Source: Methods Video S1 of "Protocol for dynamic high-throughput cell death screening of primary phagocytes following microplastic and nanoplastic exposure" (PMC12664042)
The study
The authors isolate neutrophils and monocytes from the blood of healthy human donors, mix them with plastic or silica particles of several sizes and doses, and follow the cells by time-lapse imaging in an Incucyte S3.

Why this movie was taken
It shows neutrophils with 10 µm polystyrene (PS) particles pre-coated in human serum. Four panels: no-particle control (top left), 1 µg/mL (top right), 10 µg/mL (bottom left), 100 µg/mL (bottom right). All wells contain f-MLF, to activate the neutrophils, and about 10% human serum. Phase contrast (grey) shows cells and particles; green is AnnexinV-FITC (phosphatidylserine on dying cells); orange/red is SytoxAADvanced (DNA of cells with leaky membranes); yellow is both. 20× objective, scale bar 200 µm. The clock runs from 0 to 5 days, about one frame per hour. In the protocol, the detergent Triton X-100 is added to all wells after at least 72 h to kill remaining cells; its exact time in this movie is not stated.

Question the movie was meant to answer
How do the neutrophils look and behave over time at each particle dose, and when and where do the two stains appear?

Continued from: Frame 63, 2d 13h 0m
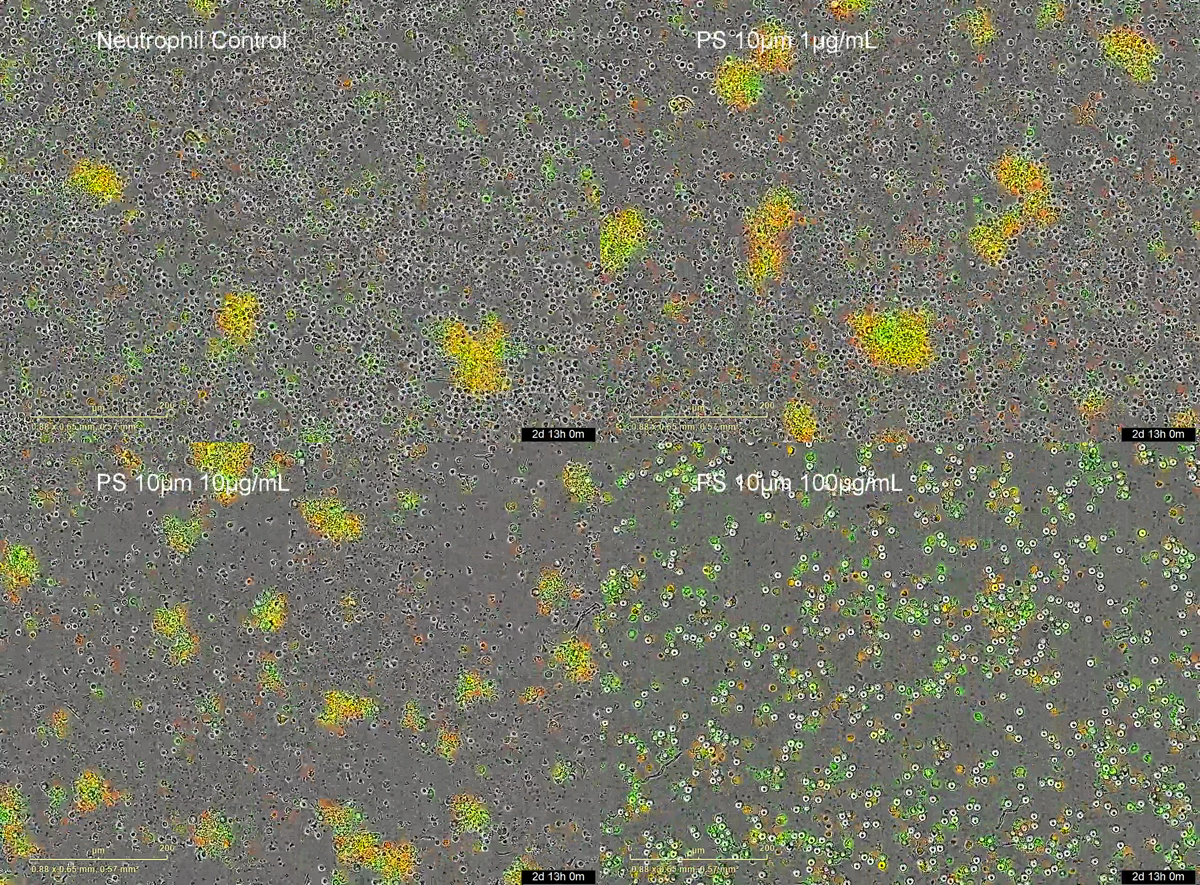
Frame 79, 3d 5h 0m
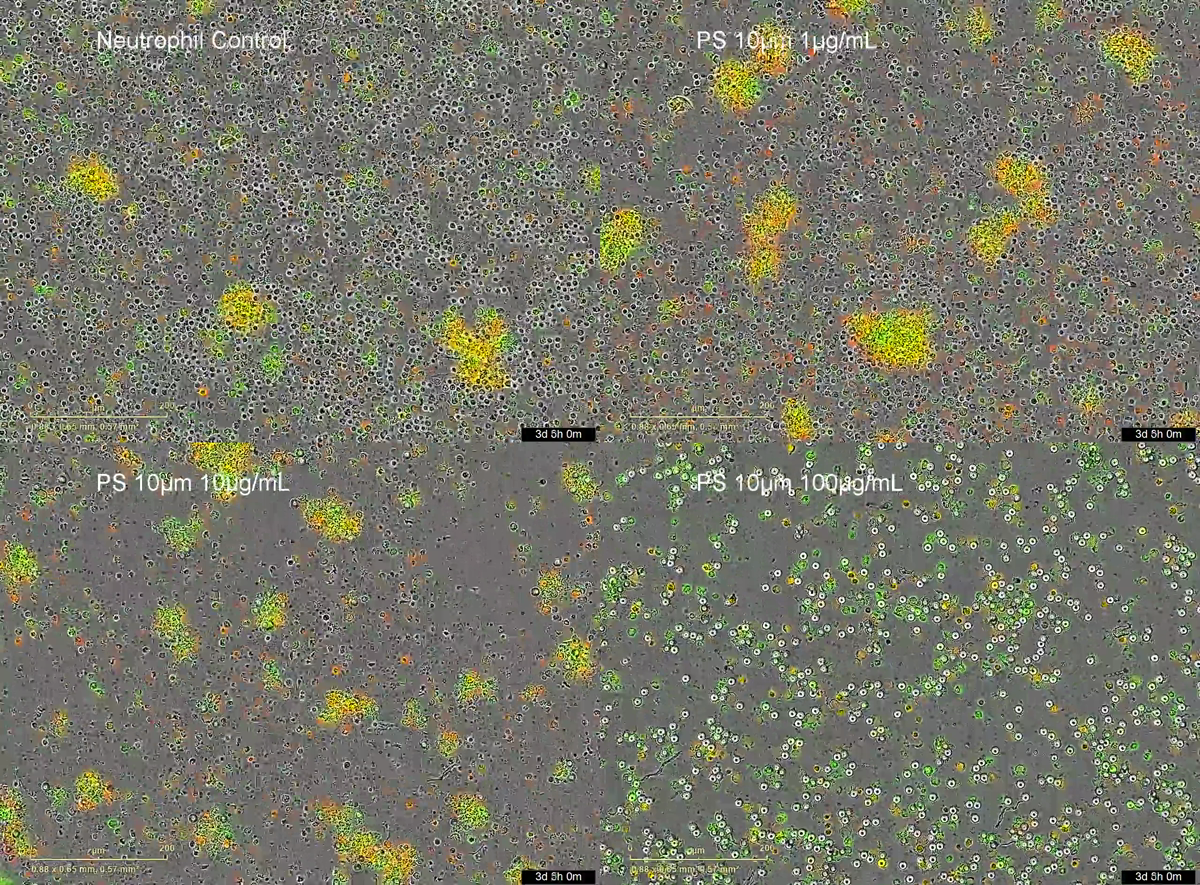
Neutrophil motility now fails through the control, and death there is a slow attrition rather than a wave. About 37% of its unstained cells hold the same spot for an hour at 77 h, up from about 10% near 62 h, so it has caught up with the 1 µg/mL well. Its clumps, which once moved 100 µm or more in a few hours, shift by tens of micrometres at most over 16 h. One contracts into a compact round body by about 68 h, with an AnnexinV-rich patch lying apart from it. Most surrounding cells still exclude both stains, but they are rounder and more gaps separate them, while small Sytox-positive spots rise from about 70 to 100 in the field. Lack of stain therefore does not mean full function: ageing cells probably lose polarity before their membranes fail, and some may detach or break up.

At 1 µg/mL, a similar number of small Sytox-positive spots is present, but more than half carry little AnnexinV, suggesting unsynchronised membrane failure or exposed nuclei, while the clumps stay put. At 10 µg/mL, the sparse unstained population thins further. At 100 µg/mL, Sytox keeps fading relative to AnnexinV, consistent with DNA loss.

No simultaneous Sytox entry occurs by 77 h, so there is no sign yet of Triton lysis.

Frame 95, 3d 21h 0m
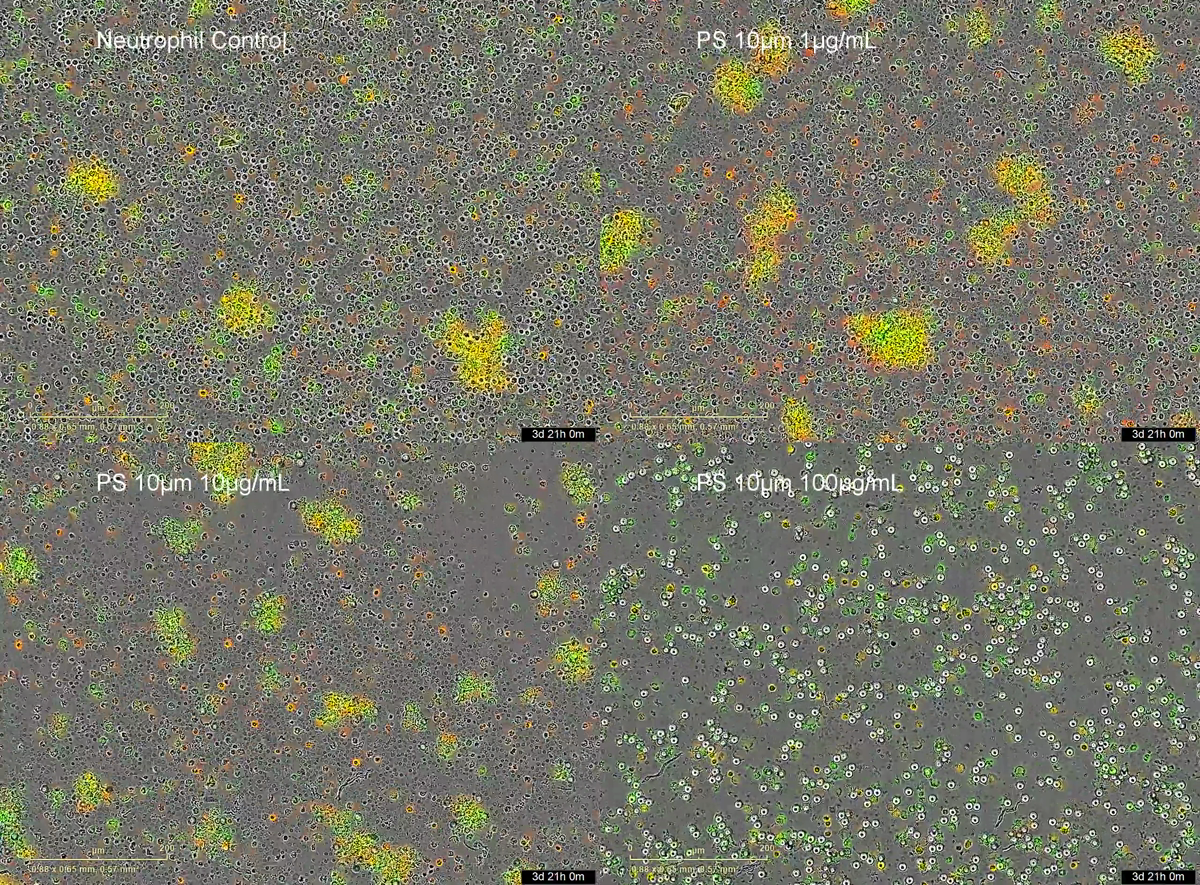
Neutrophil traction has now effectively stopped in the control and 1 µg/mL wells. Every large dead-cell clump keeps its place and outline for 16 h, including the two-armed control mass that was once repeatedly hauled and reshaped. Sticky chromatin and debris probably hold these bodies together passively.

Death continues as slow, unsynchronised attrition. Between 77 and 93 h Sytox spreads from about 15% to 21% of the control field and from 27% to 32% at 1 µg/mL, through scattered cells or remnants and around clumps, while many round control cells still exclude both stains. The bright phase halos of those cells do not fade measurably over these hours, so there is no sign that their volume or integrity collapses together.

At 10 µg/mL, several stationary clumps become relatively AnnexinV-rich, suggesting that DNA loss or degradation, inferred earlier at 100 µg/mL, may be starting there too. At 100 µg/mL, AnnexinV now also looks weaker around the beads, consistent with decaying membrane remnants; the whole field's jump near 88 h is an offset. No well-wide Sytox entry marks Triton lysis by 93 h.

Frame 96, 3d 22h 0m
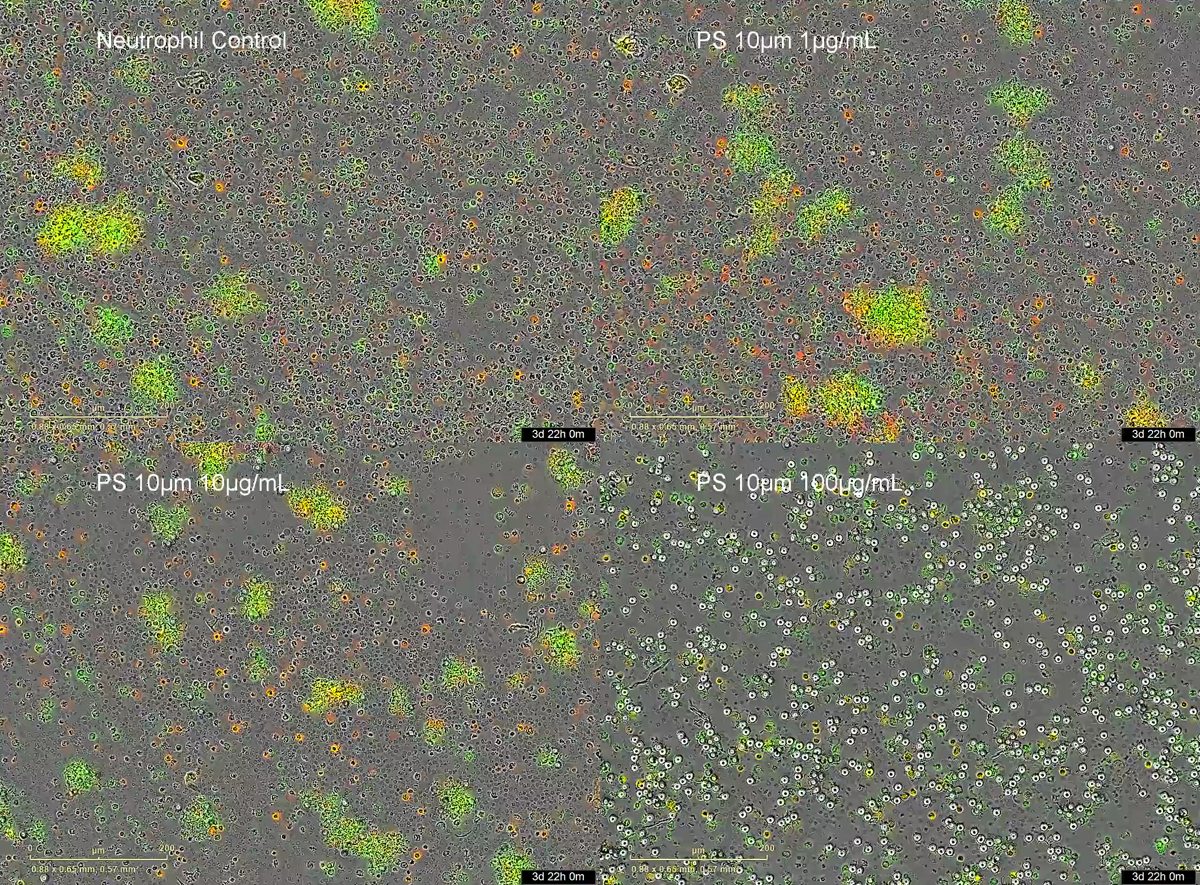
Handling of the plate between 93 and 94 h probably disturbed the dead-cell clumps and damaged many of the remaining unstained neutrophils. All four fields step sideways together by about 18 µm, unlike their usual one-axis offsets. The two-armed control mass, immobile for many hours, is gone, and differently shaped clumps lie elsewhere. At 1 µg/mL the largest mass keeps its place while clumps in the upper half of the field are rearranged or replaced, so the step cannot explain everything. The 10 µg/mL clumps hold their pattern, perhaps because they adhere better or were disturbed less. Revived motility would not do this in all wells at once.

Unstained cells look smaller and lose bright phase halos: these fall by about a third in the control and a quarter at 1 µg/mL, but not at 10 or 100 µg/mL, so general defocus is unlikely. Triton is the most plausible cause, although Sytox does not rise across the wells as lysis of intact cells should produce; the companion monocyte series shows a similar sideways step and halo loss at 90 h, also without an abrupt Sytox wave. Clumps that stayed in place lose Sytox at once: about 20% from the largest 1 µg/mL mass and 25–60% from one neighbouring group at 10 µg/mL, with less or no AnnexinV loss, while other clumps there are unchanged. Local wash-out or stripping of DNA could explain that patchiness.

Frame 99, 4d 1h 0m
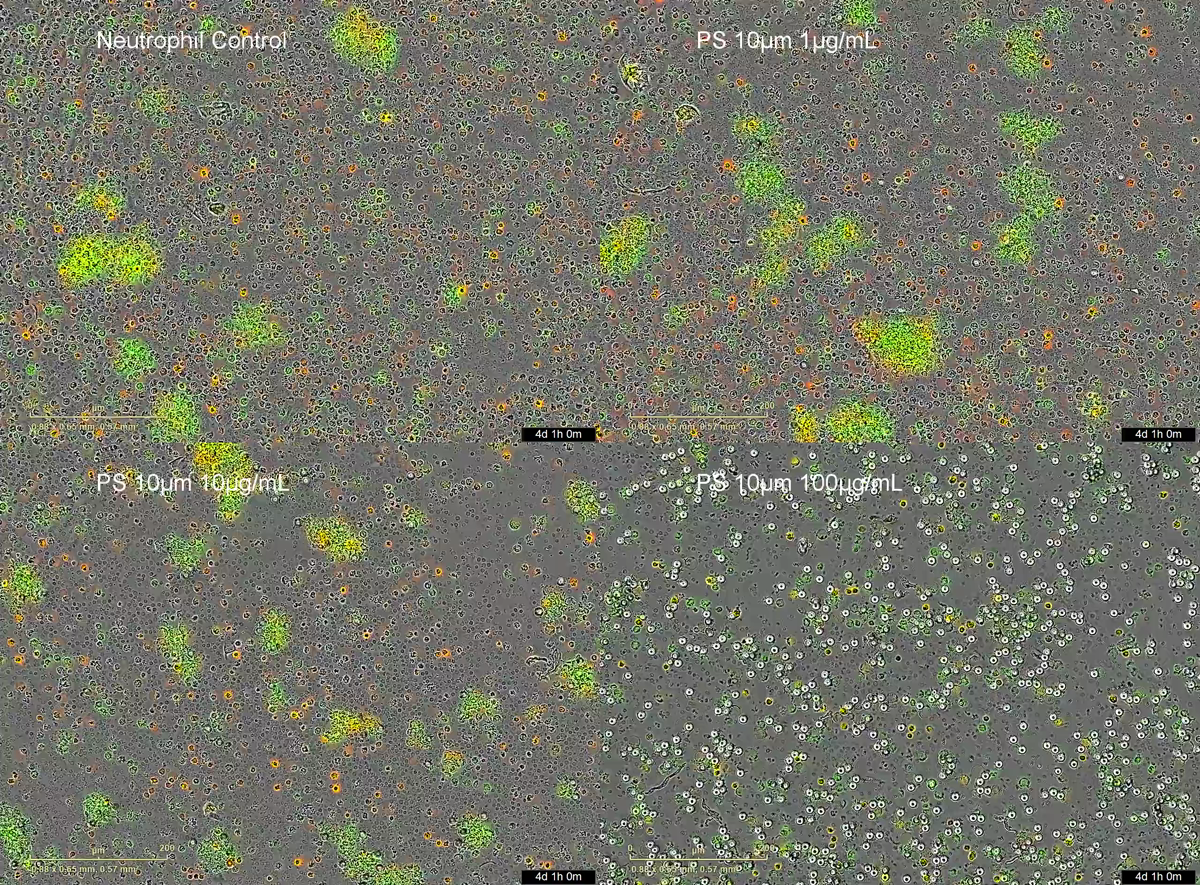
Motility does not return after the disturbance, so the neutrophils and their debris now behave as passive material, and damage to the remaining cells deepens. In the control, bright phase halos settle at about half their level before the disturbance; at 1 µg/mL they stay lower too, while at 10 and 100 µg/mL they do not fall below it. Lasting, well-specific loss of halos fits permeabilised or shrunken cells better than defocus.

From 96 to 97 h all four fields step diagonally by about 40 µm, yet dead-cell clumps keep their shapes and spacing, including the paired control mass and the largest 1 µg/mL mass. This is a second plate-wide displacement, not traction, and suggests the plate was handled again.

Triton remains the likely but unproven cause. Detergent normally permeabilises cells within minutes and would also disrupt the membranes that hold AnnexinV, yet AnnexinV stays bright on the clumps. Sytox-positive single cells rise only modestly in the control, from about 110 to 130, and not at 1 µg/mL. Cells may already have lost stainable DNA, or exposure to detergent may have been incomplete. Many control cells still lack strong Sytox, but with weak halos this is poor evidence that they are intact.

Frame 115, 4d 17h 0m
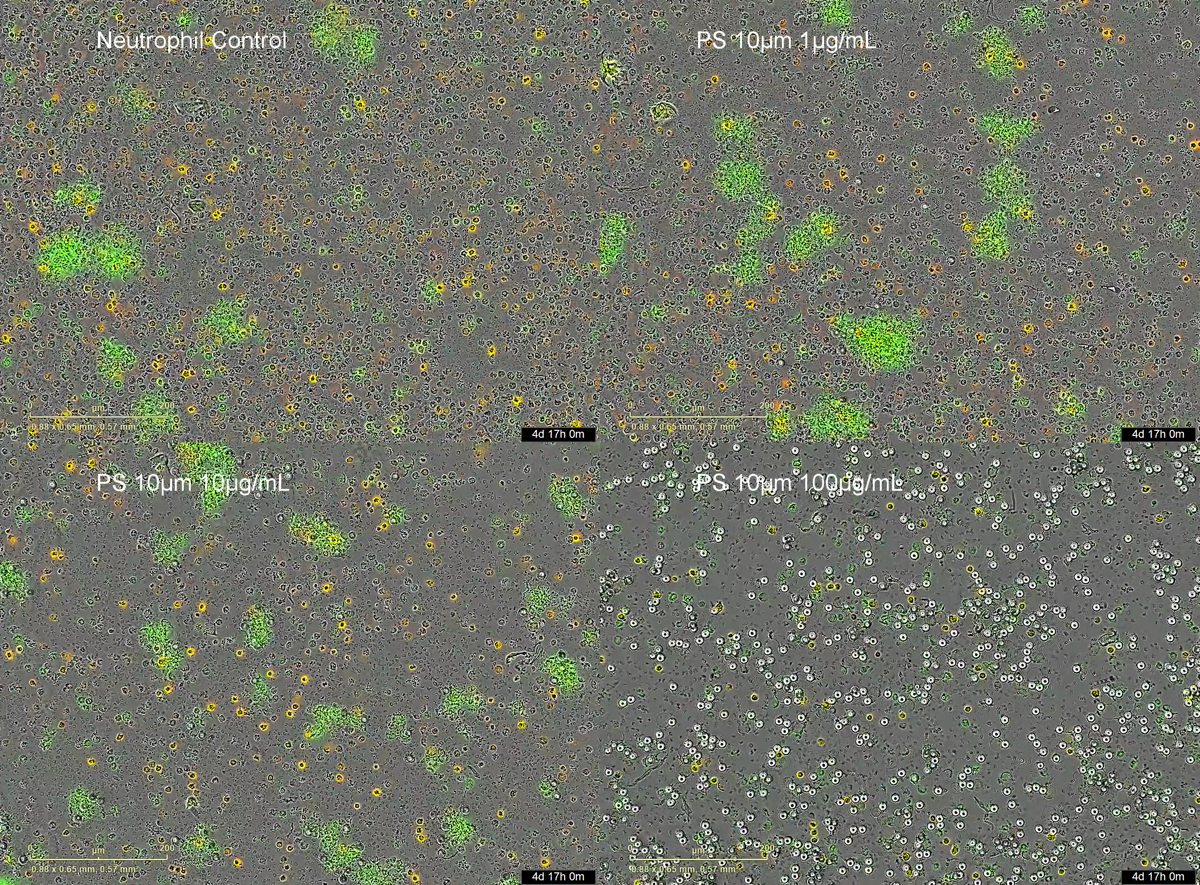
The dead neutrophils are probably losing their DNA faster than their membranes. Over 16 h, clumps in the control, 1 and 10 µg/mL wells keep their places and mostly their outlines, but their Sytox fades well ahead of AnnexinV. The largest 1 µg/mL mass loses about half its Sytox and a fifth of its AnnexinV, with roughly two thirds of the shift toward AnnexinV complete by 105 h. The paired control mass changes in the same way more slowly, about half complete by 105 h, while some 10 µg/mL clumps retain Sytox longer. This resembles the earlier loss at 100 µg/mL and fits nuclease digestion or leakage of old chromatin. Scattered single cells keep bright Sytox and increase in the control until about 105 h, so simple dye loss is unlikely.

Many of those single cells, previously Sytox-dominated, now look double-positive, especially at 10 µg/mL. AnnexinV may be reaching inner-leaflet phosphatidylserine as their membranes break down further, though channel balance could contribute.

Many round control cells still lack strong stain at 113 h, with no abrupt Sytox entry or AnnexinV loss, and their phase halos weaken further by about 105 h, so damage begun at 94 h is not reversed. The brief sideways step at 99 h is again plate-wide.

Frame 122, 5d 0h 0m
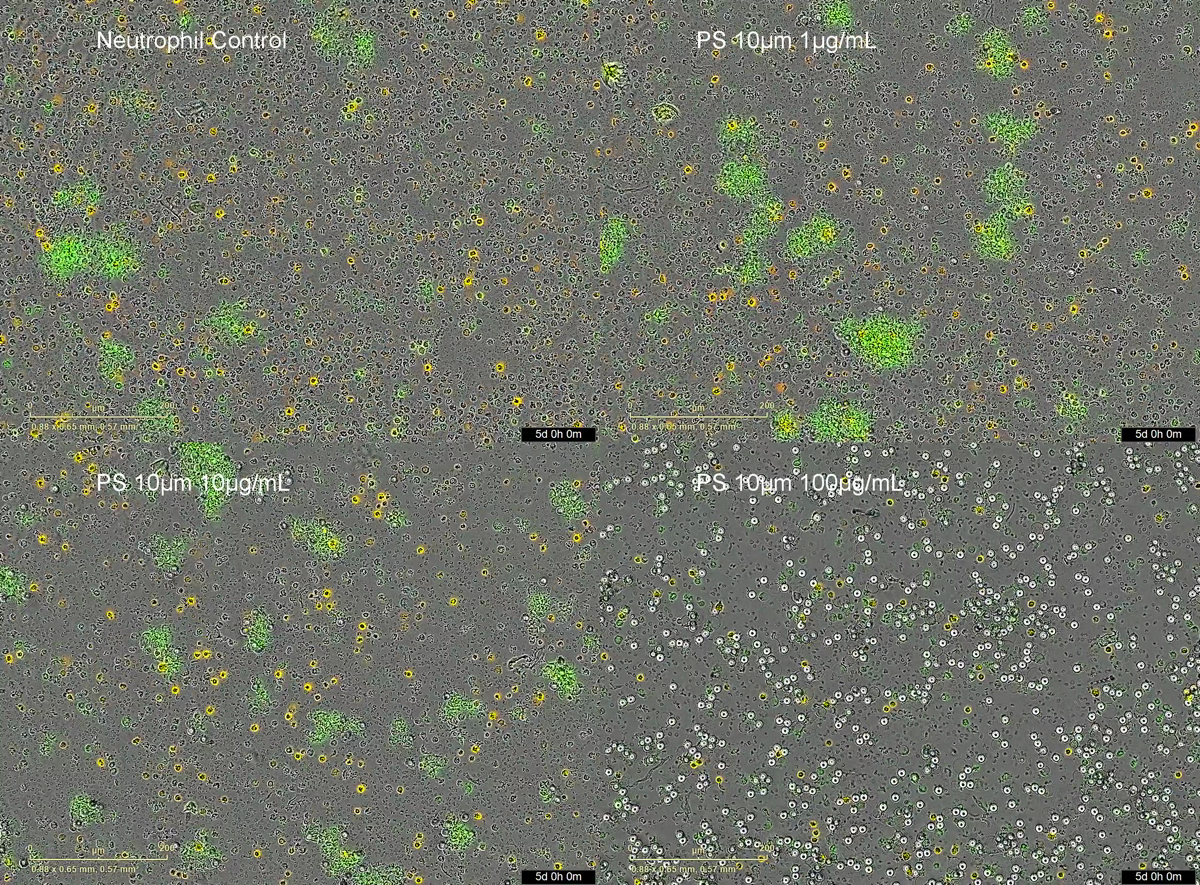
By five days, the neutrophils and their remains are decaying in place, with no sign of renewed motility. Over the last seven hours, the clumps in the control, 1 and 10 µg/mL wells keep their positions and outlines while both stains decline. In the paired control mass Sytox falls by about a quarter and AnnexinV by about a fifth, so membrane remnants now break down after much of the DNA signal has gone, though focus could contribute. Few single cells remain Sytox-dominated; most conspicuous ones are double-positive, continuing the trend toward inner-leaflet exposure. At 100 µg/mL, beads and weak AnnexinV remnants shift as a block near 119 h and return, a field offset.

Many control cells still lack strong stain, but their lost polarity and weak phase halos mean this does not prove viability. No abrupt change in these last hours looks like Triton lysis; the step at 94 h remains the best candidate. Overall, death is rapid and early at 100 µg/mL, partial at 10, and slow at 1 µg/mL, where more Sytox accumulated and motility ended several hours earlier than in the control. Whether bead contact or a soluble component drives it remains unresolved.

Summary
Neutrophils stimulated with f-MLF spread and polarise, and in all but the 100 µg/mL well they change place or shape hourly. Serum-coated beads near their engulfment limit may provoke frustrated phagocytosis, but uptake is not resolved here. At time zero most cells exclude both stains, and double-positive dead clumps exist even in the control. At 100 µg/mL, cells lose polarity by 1 h, both stains spread by 2 h, and the population has collapsed by 4 h, which fits lytic death better than slow apoptosis. At 10 µg/mL the loss is slower and partial. In the control and 1 µg/mL wells, unstained cells dominate through 45 h while dead clumps move, fuse, split and turn, probably pulled by living neutrophils. Motility fades first at 10 µg/mL (from about 42 h), then at 1 µg/mL (about 52–54 h) and in the control (about 60 h); by 77 h clump movement has almost stopped. Between 93 and 94 h all fields step sideways, clumps are rearranged and unstained cells lose their phase halos, probably through plate handling with Triton addition. Clumps lose Sytox ahead of AnnexinV from then to 120 h.

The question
Partly answered. The dose contrast is clear: early loss with both stains around beads at 100 µg/mL (0–4 h; still evident at 21 h), and sparser survivors with AnnexinV- and Sytox-rich clumps at 10 µg/mL (21 h, 37 h). The 1 µg/mL well keeps many unstained cells but is not the same as the control: from equal starts its Sytox-stained area is about 1.5 to 2 times larger (2–93 h), and its cells stop moving several hours earlier. In both, stain is mainly in clumps until slow single-cell attrition (61–93 h). By 120 h clumps are mostly AnnexinV-positive and many single cells double-positive. The movie does not establish the death route, or whether bead contact or a soluble component kills, since cells away from beads also died. The step at 94 h is the best candidate for Triton, but no sharp Sytox rise confirms it. Each dose is one field, without replicates.

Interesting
1. Dead clumps travel on divergent paths in one well (control, 25–28 h), then slow as neighbours round up. Living neutrophils may consolidate debris. Moderately confident; drift and sticky DNA contribute, and control clumps slow (53 h) before most cells stop moving (after 60 h). Track labelled live cells at minute intervals, and test actin or integrin inhibitors and DNase.

2. Sytox fades before AnnexinV, from about 53 h at 100 µg/mL and from 94 h in other clumps, patchily at first. DNA may be digested, washed out or leak while membrane remnants persist. The order is fairly sure, the mechanism uncertain, because dye loss or focus could contribute. Add fresh DNA dye late, inhibit nucleases, and measure DNA in the medium.

3. Many control cells stay unstained and keep shifting until about 60 h, long for cultured neutrophils, in which apoptosis typically ensues within 24 h (PMC11706505). They then become round and still lack strong stain at five days. Function may fail well before the membrane, or stained cells may be under-detected. Loss of movement is clear; viability is uncertain. Test ATP, caspase activity, mitochondrial potential and renewed f-MLF response, with lineage markers to exclude contaminating cells.

